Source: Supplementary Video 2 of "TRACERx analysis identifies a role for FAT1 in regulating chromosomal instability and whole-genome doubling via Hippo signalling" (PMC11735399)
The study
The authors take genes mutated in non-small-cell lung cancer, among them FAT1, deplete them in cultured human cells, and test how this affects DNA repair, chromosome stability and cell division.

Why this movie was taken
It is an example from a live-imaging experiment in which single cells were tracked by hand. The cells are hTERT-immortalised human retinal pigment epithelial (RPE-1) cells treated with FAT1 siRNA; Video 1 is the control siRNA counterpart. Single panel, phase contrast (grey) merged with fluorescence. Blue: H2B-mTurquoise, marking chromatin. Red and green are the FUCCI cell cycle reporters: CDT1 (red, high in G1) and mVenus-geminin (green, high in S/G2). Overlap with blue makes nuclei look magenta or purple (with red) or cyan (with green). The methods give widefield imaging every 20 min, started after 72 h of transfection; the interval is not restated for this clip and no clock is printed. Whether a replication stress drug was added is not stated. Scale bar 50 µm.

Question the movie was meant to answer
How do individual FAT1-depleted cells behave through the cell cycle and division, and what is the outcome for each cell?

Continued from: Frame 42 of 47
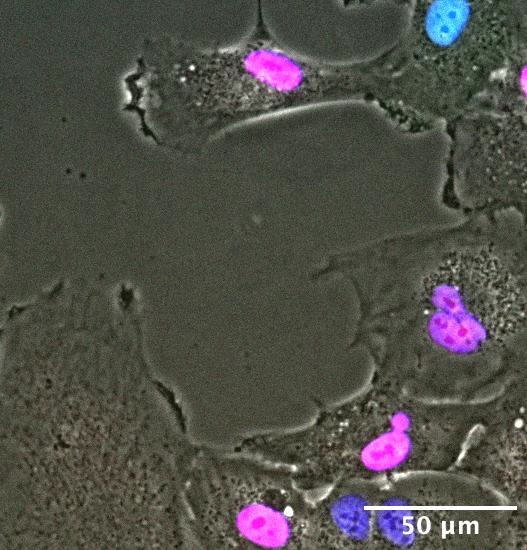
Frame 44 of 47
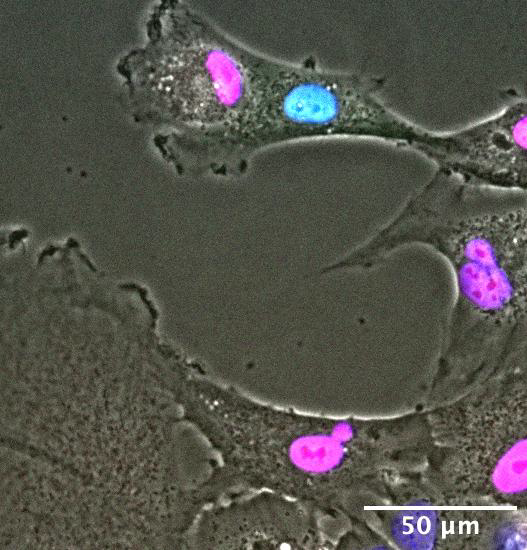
The undivided cell is being pulled out of the gap it borders, and its linked lobes travel with it, still in G1. Its margin withdrew roughly 30 µm into a taut, concave arc while one pointed process shortened, then re-extended, which fits actomyosin tension between the adhesions that still hold. The nucleus moved about 17 µm with its lobes, H2B-containing neck and nucleolus-like spots in almost the same arrangement. CDT1 stays modest and geminin absent.

The lower neighbour's main nucleus and small body crossed about 23 µm and turned together by roughly 20-25°, their junction intact, strengthening the case for a bud. The body keeps its CDT1, so its envelope probably still retains nuclear protein.

Above, the geminin-positive cell contracted as it closed on the G1 cell ahead, then spread with a stretched tail; its visible nucleoli place it in interphase. The two newly formed nuclei moved slightly apart, then one largely left view, so cytokinesis remains unresolved.

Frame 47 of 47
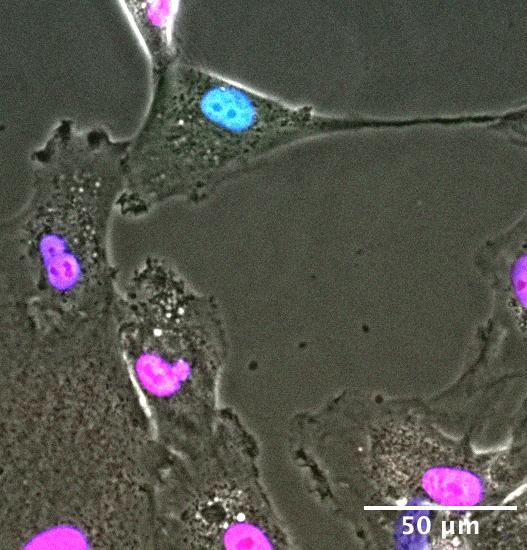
The FAT1-depleted cells end the clip separating again, with abnormal nuclei surviving large displacements. The undivided cell's lower neighbour lost the taut border it shared with the CDT1-high cell behind it, opening bare substrate in one interval, and its nucleus travelled nearly 60 µm in all, fastest as the border gave way. Its small body turned with the nucleus and now sits less rounded on a broader junction, which again favours a bud over a free micronucleus.

A bilobed, geminin-negative cell with modest CDT1 crawled in over the large flat cell. Its lobe sizes and nucleolus-like spots match the second bilobed cell, which has probably returned. The geminin-positive cell fanned out to meet it while its tail thinned to a strand; intact nucleoli show it has not entered mitosis.

The undivided cell reaches the edge of view still lobed when last clearly seen, without geminin, so no S-phase entry was recorded in about 40 frames since its mitosis. CDT1 nevertheless climbed about threefold from early G1, though it stayed below its neighbours' level. A companion clip argues against reading this as arrest: FAT1-depleted daughters there took some 35-42 frames to gain geminin, with similarly modest CDT1. Lobing outlasted migration and squeezing, but how mitosis produced it, and its dependence on FAT1, need tracked lineages and the control.

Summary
RPE-1 cells use two degradation programmes to order the cycle: CDT1 is high in G1, while geminin builds up through S/G2 until APC/C removes it at anaphase. FAT1-depleted cells still ran this sequence. No clock is printed; at the control clip's 20 min per frame, the clip spans about 15 h, and nuclear speeds and rounding times are compatible with that.

Three geminin-positive cells entered mitosis. The first rounded by frame 5 (about 1.3 h) and by frame 7 (2 h) had lost geminin, with no sister seen; its nucleus stayed lobed in G1. The second rounded by frame 7, was furrowed by frame 9 (2.7 h) and had flat daughters by frame 10. The third lost its nuclear envelope by frame 39, was round at frame 40 (13 h) and had made two nuclei by frame 41. Between divisions, the cells migrated, pulled junctions apart and rebuilt them. Squeezed nuclei recovered, but several lobed ones did not. I saw no death and no G1-to-S switch in a followed cell.

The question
Partly answered. One mitosis in three probably failed. No second chromatin mass was in the field at frames 7-9, and the nearest edge lay nearly 80 µm away, so a departed sister is unlikely. The undivided nucleus also spread to 225-250 µm² by frame 17, above its own G2 area of about 175 µm², whereas the other division halved nuclear area. Tetraploidy is therefore likely but unmeasured. Mitosis lasted under an hour. Slippage is usually described after prolonged arrest (PMC7098889), so failed segregation or cytokinesis fits better. The companion FAT1 clip, labelled failed cytokinesis, instead shows over twenty rounded frames before a multilobed nucleus forms. The second cell divided, and its visible daughter's nucleus proved pliable; cytokinesis in the third is unresolved. Anaphase was never resolved well enough to score bridges or laggards. Dependence on FAT1 needs the control and many tracked cells.

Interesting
First, how did the first cell fail? A chromatin bridge can make the furrow regress and leave a tetraploid cell (PMC8699595), and could also draw one nucleus into two linked lobes. This is a guess, since no furrow was caught. Lobing alone does not prove failure: in another companion clip, a FAT1-depleted cell that did divide left lobed nuclei after a bridge. The second bilobed cell, with its smaller nucleus, may have such an origin. Imaging every 2-3 min, plus DNA content and centrosome counts, would separate these routes.

Second, the small lobe seems joined by an H2B-containing neck and holds CDT1 (frames 33-35), suggesting a shared, import-competent envelope. I am moderately confident. Lamin B1 staining in three dimensions and photobleaching one lobe would test the link; γH2AX would test for damage. CDT1 rose about threefold over G1 without geminin by about 13 h, but FAT1-depleted daughters in the companion clip took 35-42 frames to reach geminin, so this does not show arrest. Longer tracking with a p21 reporter would tell.

Third, a bilobed G1 cell blebbed and respread repeatedly (frames 13-22), and junctions often failed under tension, once with a recoil of about 50 µm (frames 36-37). Altered contractility after FAT1 loss is possible but speculative. Traction measurements, ROCK inhibition, controls and FAT1 rescue would test it.

